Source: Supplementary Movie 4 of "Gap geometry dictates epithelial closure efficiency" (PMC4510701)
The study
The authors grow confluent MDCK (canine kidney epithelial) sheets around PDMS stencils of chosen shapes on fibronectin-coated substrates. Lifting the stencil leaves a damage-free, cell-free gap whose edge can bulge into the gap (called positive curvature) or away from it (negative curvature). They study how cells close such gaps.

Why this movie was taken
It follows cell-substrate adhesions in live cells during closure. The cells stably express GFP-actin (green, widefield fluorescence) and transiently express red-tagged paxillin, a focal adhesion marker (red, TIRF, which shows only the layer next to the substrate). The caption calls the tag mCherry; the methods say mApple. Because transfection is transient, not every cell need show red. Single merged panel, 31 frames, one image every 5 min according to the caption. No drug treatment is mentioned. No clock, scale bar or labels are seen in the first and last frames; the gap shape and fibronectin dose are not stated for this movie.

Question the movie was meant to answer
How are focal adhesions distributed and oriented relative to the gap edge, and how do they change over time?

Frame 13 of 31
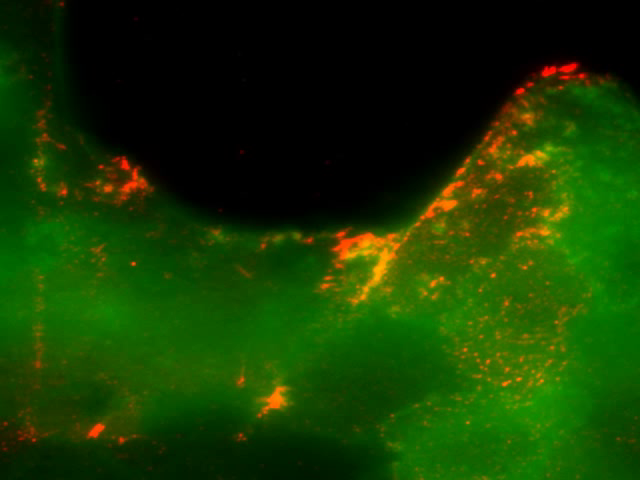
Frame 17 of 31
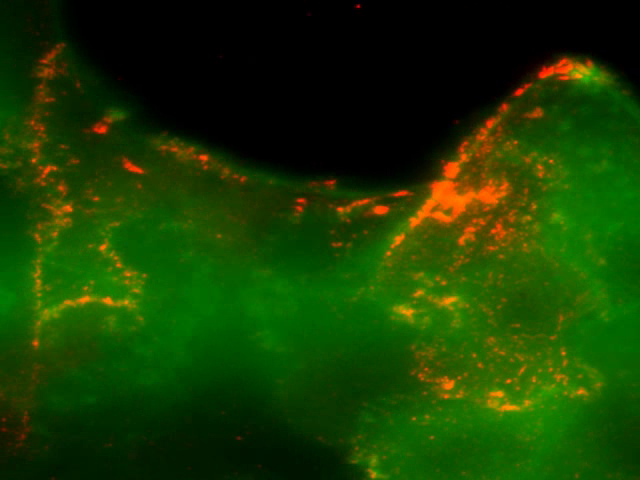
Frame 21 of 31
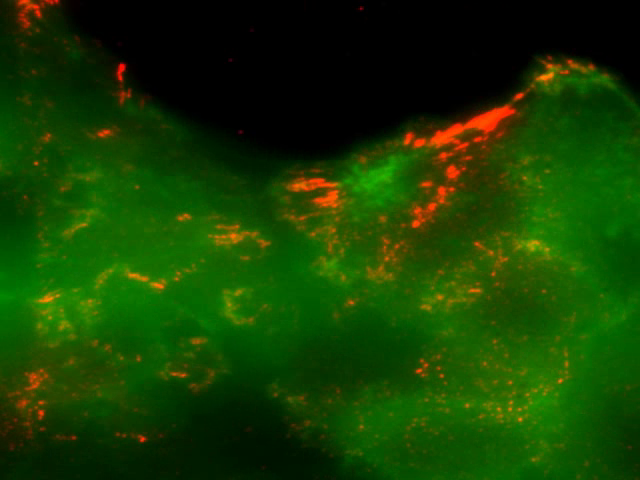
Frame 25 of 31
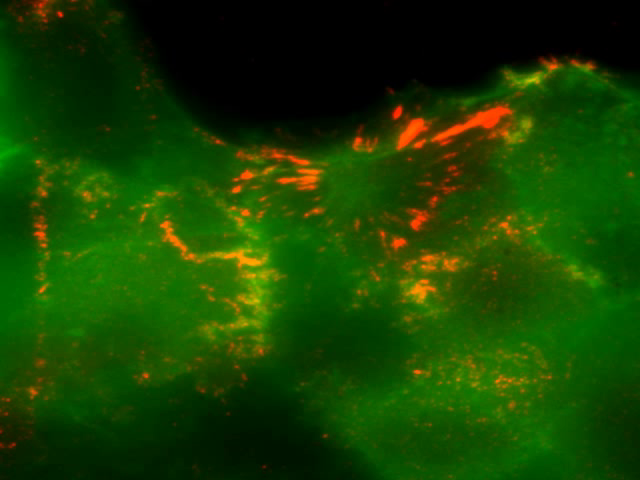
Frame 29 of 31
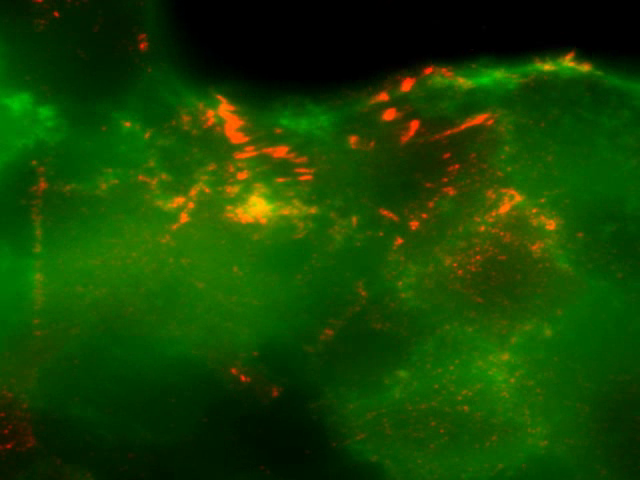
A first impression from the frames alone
Edge-parallel streaks may belong to a cell crawling sideways along the margin or under its neighbour. Seen: the streak cluster and the actin centre both shift leftward along the margin in frames 19-24. At frame 21 the cluster sits in a rounded lobe whose front faces the left neighbour, and small adhesions spread farther left at frames 22-23. The streaks parallel the gap edge but are roughly perpendicular to this lateral front. Inference: they may be ordinary radial adhesions of a right-hand cell invading sideways, rather than anchors of an edge cable. Orientation measured only against the gap edge would then misclassify them. Replacement of separate adhesions, or contraction of the star, could also shift the cluster.

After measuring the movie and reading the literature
Edge-parallel grips may come from sideways crawling
In one event in one movie, a lobe spread sideways along the edge of a closing gap and laid down new grip points around an actin star; the grips on its left fit "parallel to the gap edge" and "pointing at the star" equally well, so angle to the edge alone cannot say what they do.

What could not be decided comes first. The question is whether a cluster of edge-parallel adhesions belongs to a cell crawling sideways. That needs membrane labels, which this movie lacks, and a front angle, which my automatic trace failed to give; the lobe's sideways-facing contour is seen only by eye. Within the cluster itself, the star line fits better than the gap edge in 28 of 50 measurements, no better than chance. This is one event in one movie.

What is seen is solid. The cluster's left end moves from x = 353 to 274 between frames 19 and 22, and adhesions reach about 230 by frame 25, roughly 10 um by the scale bar of Suppl. Fig. 5. The actin star shifts 65 px left in frames 20-24 while a static footprint line stays put. The cluster advances by gaining and losing adhesions, and from frame 22 they are mostly fixed. This looks like crawling rather than dragging.

The surrounding adhesions support a radial array. Outside the left cluster they align with the star better than shuffles in 5 of 6 frames (frame 22 fails), and where edge and star predictions differ by over 30 degrees the star wins 30 of 44, counting recurring adhesions more than once. The array is present in frames 21 and 23-28, with no star-centred array before the lobe formed. Part of the right-hand row may simply follow the old stencil line.

The reader's 'rather than anchors of an edge cable' is a false choice. Fibres join the star to the edge bundle in frames 21-25, and more weakly the left streaks to the star in 21-24. That crawling places adhesions and the bundle then pulls on them is my inference; no force was measured here.

The source paper measures angles only against the gap edge, in tissue fixed at 15 min. Its live still, about frame 18 of this movie, carries 'Parallel' labels near this corner just before the lobe advances. Its statistic is not challenged, since the event comes much later. The nearest opened paper uses the same edge-referenced angles; under-neighbour lamellipodia and lamellipodia guiding a purse-string are known. No opened companion movie shows a matching lobe (0 of 3).

Verdict: a real movement with a plausible but unproven ownership reading, and a modest caution about reference frames. Mosaic membrane labels with paxillin, faster than one frame per minute, would settle it.

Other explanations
1. Plain edge-cable anchors (the paper's reading). For: left streaks 7-21 deg from edge, 22 of 50 fit the edge better, fibres join them to the bundle. Against as sole account: the other sectors follow the star (30 of 44 where models differ), and a moving front precedes them. Sole explanation 0.25; as a co-function 0.55.
2. Streaks belong to the left cell. For: sparse edge-parallel streaks lie there under its cable in frames 16-18. Against: those near x = 300 are gone by frame 20, before the new front at 319 arrives, and new ones advance from the right. No ownership label. 0.25.
3. Contraction of the star drags the cluster. Against: no coherent translation at any lag, adhesions fixed after frame 22 while the star still moves. 0.1 as main cause.
4. Drift, focus or display artefact. Against: footprint line and right-hand adhesion row stay put (row correlation 0.59-0.81). Under 0.03.
5. Substrate template: the right-hand row lies on the original stencil line, where Suppl. Fig. 1 reports a thin low-fibronectin line. May position that row, and so part of the 'array', but not the left cluster on new ground. 0.3 as contributor.

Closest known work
Nearest: PMC12527913 (passages opened). Same: curved MDCK gaps, paxillin angle measured to the wound, 0-18 deg called parallel and tied to purse-string. Differs: adds ER; no sideways lobe in the passages read.
PMC4510701 (source, opened): same movie, edge-parallel adhesions read as cable-coupled.
PMC7810754 (passages opened): MDCK extrusion; basal lamellipodia help orient the purse-string, radial cables tie it to paxillin adhesions. Same coupling, different setting.
PMC8784505 (passages opened): MDCK cryptic lamellipodia beneath the cell in front, seen with mixed LA-mCherry/LA-EGFP cells; the mosaic test needed here; no gap-edge adhesion angles in the passages read.
PMC4309897 (abstract only, not opened): closure over non-adherent gaps by supracellular contractility.
Left as new: only one live example in which edge-parallel streaks arise behind a sideways front and are linked by fibres to an edge bundle. Nine searches found no paper describing this; the search covers titles and abstracts only.

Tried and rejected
Automatic front trace, frames 19-22: failed. Radial versus edge test within the left cluster: no decision, 28 of 50. Convergence test, frames 14-31: star point wins in 21 and 23-28, fails in 22, weaker in 29, absent before and after. At threshold 25, frame 22 is better fitted by a single direction (22.3 vs 23.8 deg). Fixed-box centroid: non-monotonic in 17-20, mixes left-cell adhesions. Star peak outside frames 20-24: unreliable. Background registration of the lower right was noisy (up to 14 px in 22-23), so drift rests on the footprint line. Sliding search: none found. GFP contrast for over, under or beside: cannot tell. Movies 2, 5, 7: no repeat. An earlier draft said ten searches; it was nine.

